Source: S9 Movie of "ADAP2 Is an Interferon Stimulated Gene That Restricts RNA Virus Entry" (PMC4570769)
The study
The authors ask whether ADAP2, a GTPase-activating protein for the small GTPase Arf6 that binds membrane phosphoinositide lipids, affects infection by several RNA viruses, and they examine where the protein sits and how it moves inside cells. Because available antibodies did not work for immunostaining, they follow ADAP2 expressed as a fluorescent fusion protein.

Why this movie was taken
It is one of a set in which tagged ADAP2 is imaged together with a marker of one endosomal or lysosomal compartment. Here living human U2OS cells, with no virus added, were transfected with GFP-ADAP2 (green) and mRFP-LAMP1 (red, marker of lysosomes). It is a single merged panel; places where both signals overlap look yellow. Imaging was on an inverted incubator microscope at 37°C, about 48 h after transfection, one image every 10 min; the file has 8 frames. No clock or scale bar is shown.

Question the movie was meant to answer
Where are ADAP2 and LAMP1 relative to each other in a living cell, and does this change over time?

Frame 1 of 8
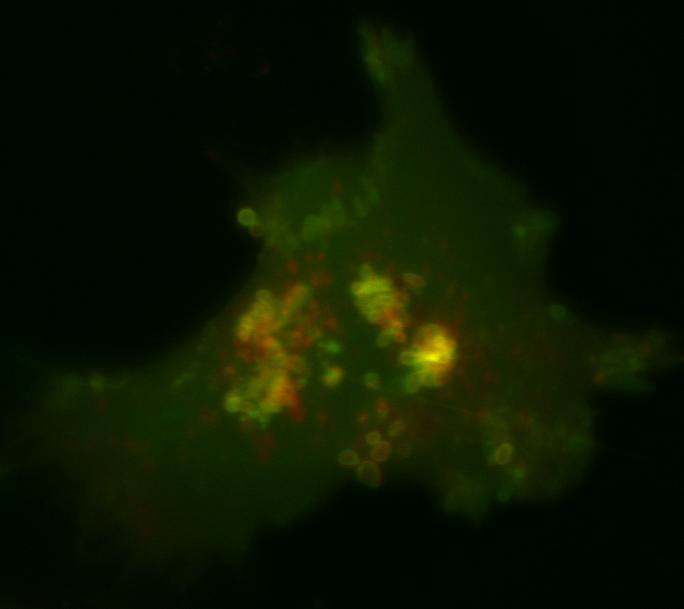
This U2OS cell is making two tagged proteins that report on its endolysosomal system. LAMP1 is a transmembrane protein that marks the limiting membrane of late endosomes and lysosomes, the compartments where internalised cargo ends up for degradation. ADAP2 is a soluble protein that can bind phosphoinositides and promotes GTP hydrolysis by Arf6, a regulator of plasma membrane traffic and cortical actin, so it can exchange between cytosol and membranes. The movie asks whether ADAP2 stays at the cell surface and early compartments or also occupies LAMP1 membranes, and whether that changes over time.

At the start, ADAP2 is already in several pools. A diffuse haze through the cell body and protrusions suggests a cytosolic fraction, and patches at the protrusion tips probably reflect ruffled or folded membrane. Large vesicles crowd into central clusters, where both proteins are strong. Widefield blur could exaggerate overlap there, but isolated vesicles near the lower margin show both signals around a hollow lumen, which places them on the same limiting membrane. The sharing is incomplete: many small puncta carry mainly LAMP1, and a few vesicles between the clusters mainly ADAP2. The large vesicles may be macropinosomes maturing toward lysosomes, or endosomes swollen by overexpression; one frame cannot distinguish these.

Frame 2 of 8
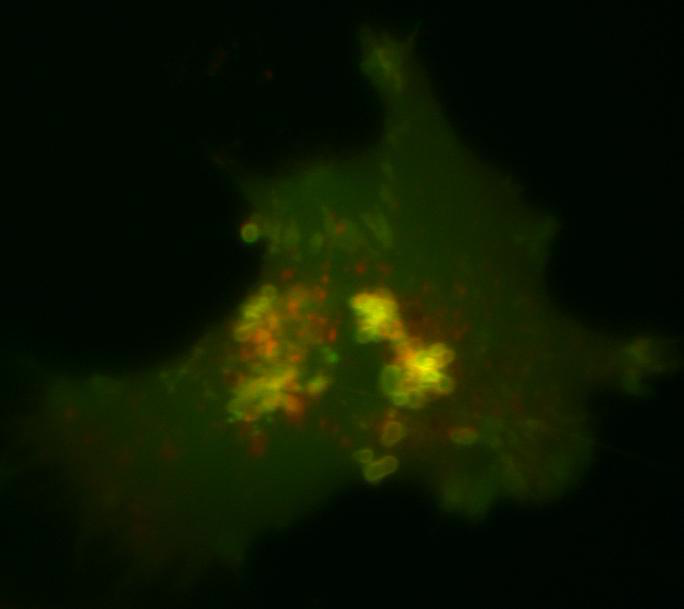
The large endolysosomes are rearranging while the cell itself stays almost still, and ADAP2 remains on LAMP1-bearing membranes as they move. Near the lower margin, the group of separate round vesicles has become fewer, larger profiles, one elongated and apparently two-lobed, and both proteins still outline the lumen. This would fit homotypic fusion, common among late endosomes and macropinosomes, but ten minutes between images also allows vesicles to leave, overlap or press together.

The two clusters on the other side of the central gap now nearly meet, and the nearer one is brighter in both signals. Clustering probably reflects dynein-driven transport along microtubules plus tethering; the brightening may be tighter packing or a focus shift rather than new ADAP2 recruitment. A mainly ADAP2 vesicle that lay in the gap is no longer separate, and a similar one now sits against that cluster, so it may have docked there. Small LAMP1 puncta still carry little ADAP2, so the sharing remains selective.

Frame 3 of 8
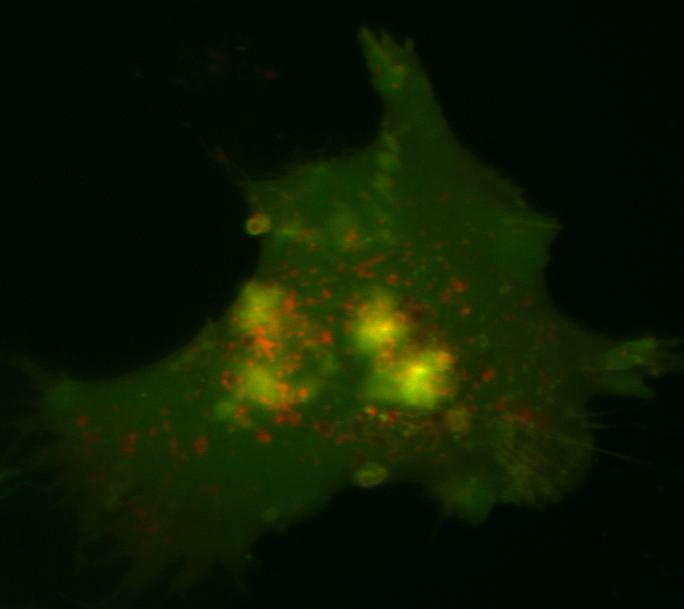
The cell now shows a second, largely separate lysosome population: many small LAMP1 puncta and a few short, tubule-like profiles, scattered from the perinuclear region into the protrusions, with little ADAP2. They probably did not form in ten minutes. The focal plane seems to have moved toward the substrate, since the spiky cell edges sharpened while the big clusters blurred. The large vesicles carrying both proteins therefore probably sit higher, in the thick cell centre, and the small lysosomes in thinner cytoplasm beneath and around them. Seen sharply, these puncta strengthen the case that LAMP1 alone does not predict ADAP2; membrane lipids may decide.

The vesicle at the cell's concave edge, previously outlined mainly by ADAP2, now shows more LAMP1, including a spot within its outline. It may be gaining lysosomal membrane as it matures, though refocusing could contribute. At the lower margin one oval vesicle replaces the lobed profile and its neighbour, but blur leaves fusion unproven. The cluster brightening noted earlier is likewise weak evidence for recruitment.

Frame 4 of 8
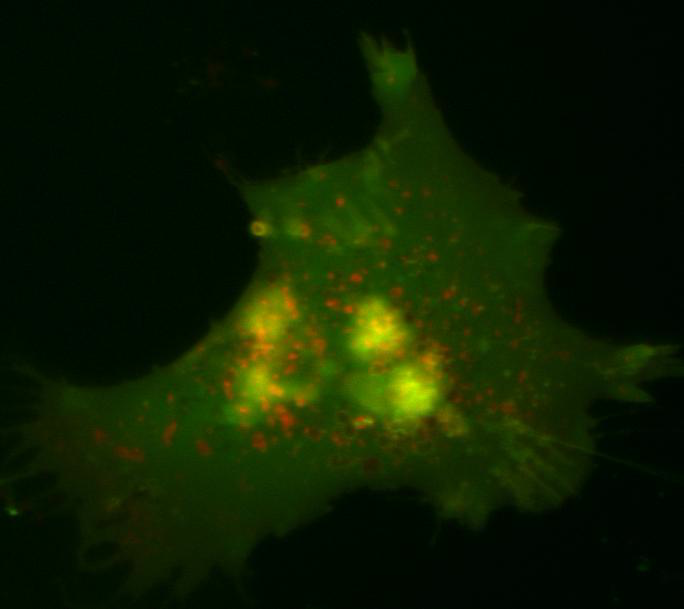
The endolysosomal system is behaving as two populations with different mobility. The small LAMP1 puncta have largely changed their arrangement, and most cannot be matched to their earlier positions, as expected if kinesin and dynein carry them along microtubules for much of ten minutes. The large clusters rich in both proteins stay near the cell centre, probably because big, crowded vesicles move poorly. Most scattered puncta still carry little ADAP2, although roughly four in ten coincide with a local ADAP2 peak, well above chance, so the selectivity is partial.

The vesicle at the concave edge is now a smaller, crisper ring with both proteins around its lumen. This fits a maturing macropinosome losing fluid and membrane while holding more LAMP1 than at the start, although focus also affects its apparent size. The oval vesicle at the lower margin has gone; it may have fused, moved inward, collapsed or left the focal plane.

Straight streaks in the lower protrusion carry ADAP2, but the LAMP1 signal rises along them almost in proportion. They are probably membrane folds or thicker ridges containing both proteins, so they do not show a separate ADAP2 surface pool; overexpressed LAMP1 may reach the plasma membrane.

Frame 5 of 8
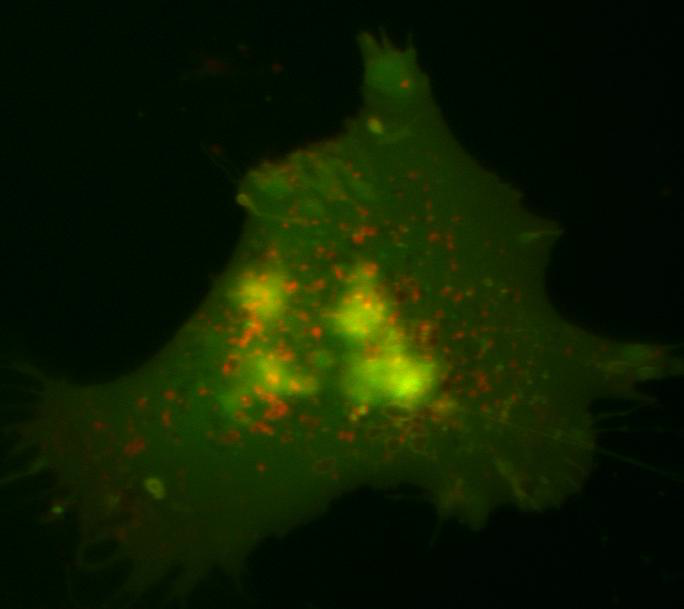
The cell has begun to push its concave margin outward. Over the first 30 minutes this margin stayed put or drew back slightly; it has now advanced by roughly the width of the vesicle that sat there, or a little more. Folded membrane beside the corner carries both ADAP2 and LAMP1 signal, as expected of ruffling over an actin-driven protrusion. Similar folds lay near this corner in earlier frames, so they do not by themselves explain why the edge started to move.

The ring vesicle at that edge is gone. A small bulb with a thin tail running into the cell sits further along the margin, and a similar bulb lies beside a curved streak at the base of the upper protrusion. The first may be the same vesicle, carried outward and pulled into a tubule, or a curling ruffle; ten-minute sampling cannot decide. The maturing-macropinosome reading therefore stays possible but unproven.

A hollow vesicle carrying both proteins has appeared in the lower-left protrusion, by uptake, transport or entry into focus. The two clusters across the central gap are bridged by both proteins, though blur hides any fusion. Near the lower margin, a faint LAMP1 outline lies around an ADAP2-poor space, with hardly any ADAP2 rim. Small LAMP1 puncta have rearranged again.

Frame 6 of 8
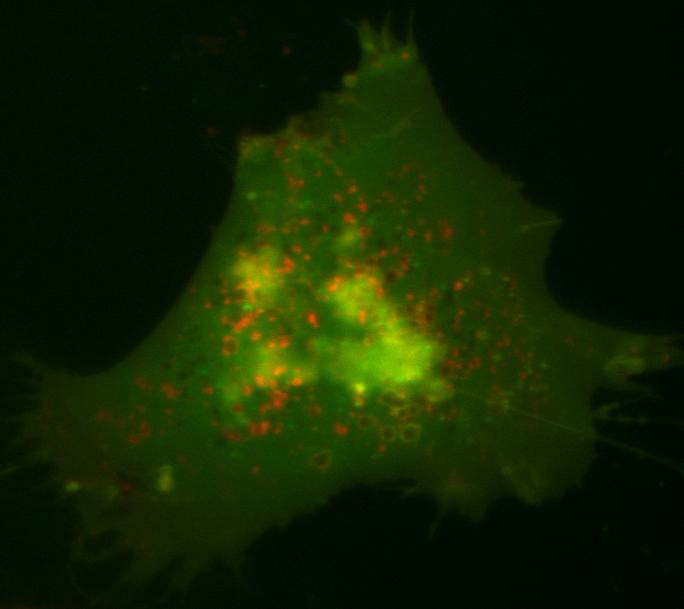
The cell keeps spreading along the concave margin: the edge has advanced by about as much again as in the previous interval, and the folds have largely given way to a flatter sheet. This fits actin-driven protrusion in which ruffles flatten or fold back, and supports reading those folds as transient surface membrane. The bulb with a tail is gone. A small ADAP2-rich spot with weaker LAMP1 lies just inside that edge, but nothing shows it came from the bulb, so uptake remains unproven. Small LAMP1 puncta now reach into the corner.

Near the lower margin, several hollow vesicles stand out with both proteins around the lumen, probably because they are better focused. The isolated LAMP1 outline seen ten minutes ago is still there, and now has a faint ADAP2 rim. A hollow LAMP1 vesicle beside the left clusters carries little ADAP2, so being large and hollow does not by itself bring ADAP2.

The clusters across the gap form a more continuous band, and their balance has shifted: LAMP1 relative to ADAP2 is about a quarter lower than at 20 min. Small LAMP1 puncta have not dimmed over this time, so general bleaching is an unlikely cause. ADAP2-rich vesicles may have joined, ADAP2 may have accumulated, or vesicles at another height may now contribute.

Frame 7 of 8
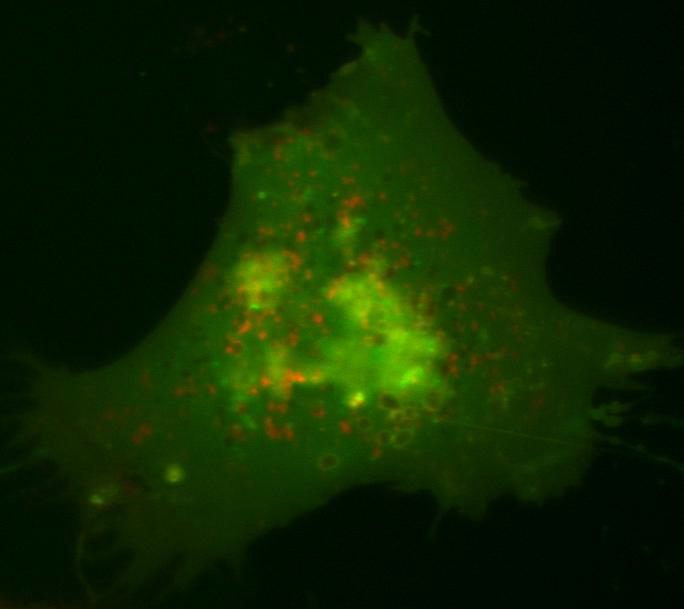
ADAP2 still marks the rims of the large vesicles as they move and regroup. Near the lower margin, the isolated LAMP1 ring has stayed almost in place for about 20 minutes, and its ADAP2 rim is clearer than before while its LAMP1 rim is not. It may be acquiring ADAP2, but the change is small and focus could contribute. Its neighbours toward the central cluster press together in a tighter group, which fits tethering; no fusion is resolved.

In the lower-left protrusion, two bodies lie further inward. The larger, carrying both proteins, has rounded up from an elongated profile. The smaller is richer in ADAP2 and has travelled in from beyond the margin, where it lay among the filopodia 20 to 30 minutes ago. If these are the same bodies throughout, this fits retrieval toward the cell centre.

The hollow LAMP1 vesicle beside the left clusters probably persists, still with little ADAP2. Small LAMP1 puncta have rearranged, some lining up along the lower left cluster. The opposite cluster looks still richer in ADAP2, but in this interval LAMP1 dimmed in puncta, clusters and cytoplasm alike, probably through bleaching or focus, so this step is not evidence of recruitment. The margin at the concave corner has almost stopped advancing.

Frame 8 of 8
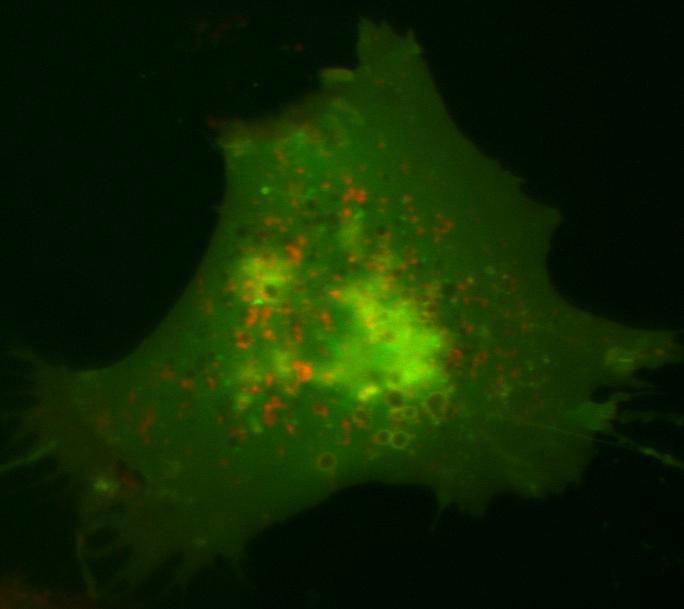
ADAP2 and LAMP1 still share the rims of many large vesicles at the end of the movie. Near the lower margin, the tight group now resolves into separate rings, two of them touching, so these vesicles had not all fused; they may be tethered. The isolated ring has again stayed almost in place, about 30 minutes after its LAMP1 outline was first clear, and still has both proteins on its rim. Beside the left clusters, a similarly persistent LAMP1 ring still has little ADAP2. Selectivity therefore outlasts the rearrangement of small lysosomes, probably reflecting membrane lipid identity. The small ADAP2-rich spot near the concave edge also persists, but it has some LAMP1 signal and is not a clean exception.

In the lower-left protrusion the larger body is gone, through collapse, fusion or defocus; the smaller, ADAP2-rich one remains but has nearly stopped moving inward.

At the surface, the concave edge has barely advanced, so its spreading was a burst of about 20 minutes. The small fold at the base of the upper protrusion has grown into a flap carrying both signals, consistent with renewed ruffling.

Overall, colocalisation is persistent but partial. The clusters across the gap remain richer in ADAP2 relative to LAMP1 than at the start, so the balance there did change.

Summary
ADAP2 in this U2OS cell is divided between cytosol and the rims of large endolysosomal vesicles, and also appears with LAMP1 signal on surface folds, consistent with a soluble protein that binds membrane lipids. At 0 min, large vesicles carrying ADAP2 and LAMP1 sat in central clusters and at the lower margin. From 20 min, partly because focus shifted, many small LAMP1 puncta became visible, most with little ADAP2. These rearranged between images, probably along microtubules, while the clusters stayed near the cell centre. The two clusters across the central gap were bridged by 40 min and formed a broad band by 50–70 min, becoming richer in ADAP2 relative to LAMP1. At the lower margin, distinct rings were visible at 50–70 min; two touched at the end, suggesting tethering, but no fusion was resolved. The concave margin stayed put or drew back slightly until 30 min, advanced strongly between 30 and 50 min, probably through actin-driven spreading, then nearly stopped.

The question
ADAP2 and LAMP1 partly share compartments, and this persists for 70 min. Hollow vesicles with both proteins around the lumen show it best in frames 1, 6 and 8; one LAMP1 ring stays almost in place from frame 5 to 8, with an ADAP2 rim that becomes clearer after frame 5. Most small LAMP1 puncta carry little ADAP2, but about 40% coincide with a local ADAP2 peak, against about 10% expected by chance. The balance changes in the clusters: LAMP1 relative to ADAP2 falls by about 40% across the gap and about a quarter on the left. Across the gap, much of the fall comes before frame 7, while small LAMP1 puncta are not dimming; the drop at frame 7 is general and probably bleaching or focus. Recruitment of ADAP2, arrival of ADAP2-rich vesicles and a change of focal plane are not separated. Location is answered clearly for isolated rings, change over time only partly. It shows one overexpressing cell.

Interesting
1. Hollow LAMP1 vesicles differ in ADAP2: rings at the lower margin have it, while one beside the left clusters has little. Lipid identity or maturation stage could decide. The difference is fairly certain, the cause a guess. Test with phosphoinositide probes, PIKfyve or PI3-kinase inhibition, and lipid-binding mutants of ADAP2.

2. The concave margin advanced in one burst of about 20 min, with folds carrying both signals beside it. Similar folds were there before the burst, so they do not predict it. ADAP2 might limit Arf6 activity during ruffling, or simply follow folded membrane; nothing here separates these. Test with a membrane marker, faster imaging, ADAP2 depletion and a GAP-dead mutant; dextran uptake would show whether folds form macropinosomes.

3. Small round spaces lacking ADAP2 appear in the cytosol from about 20 min and stand out at 70 min. Some coincide with LAMP1 puncta, so they are probably lysosomes displacing cytosolic ADAP2; others lack both proteins and could be lipid droplets, unlabelled endosomes or light-stress vacuoles. Earlier absence may reflect focus. Test with lipid-droplet dye, dextran, early-endosome markers and lower light exposure.

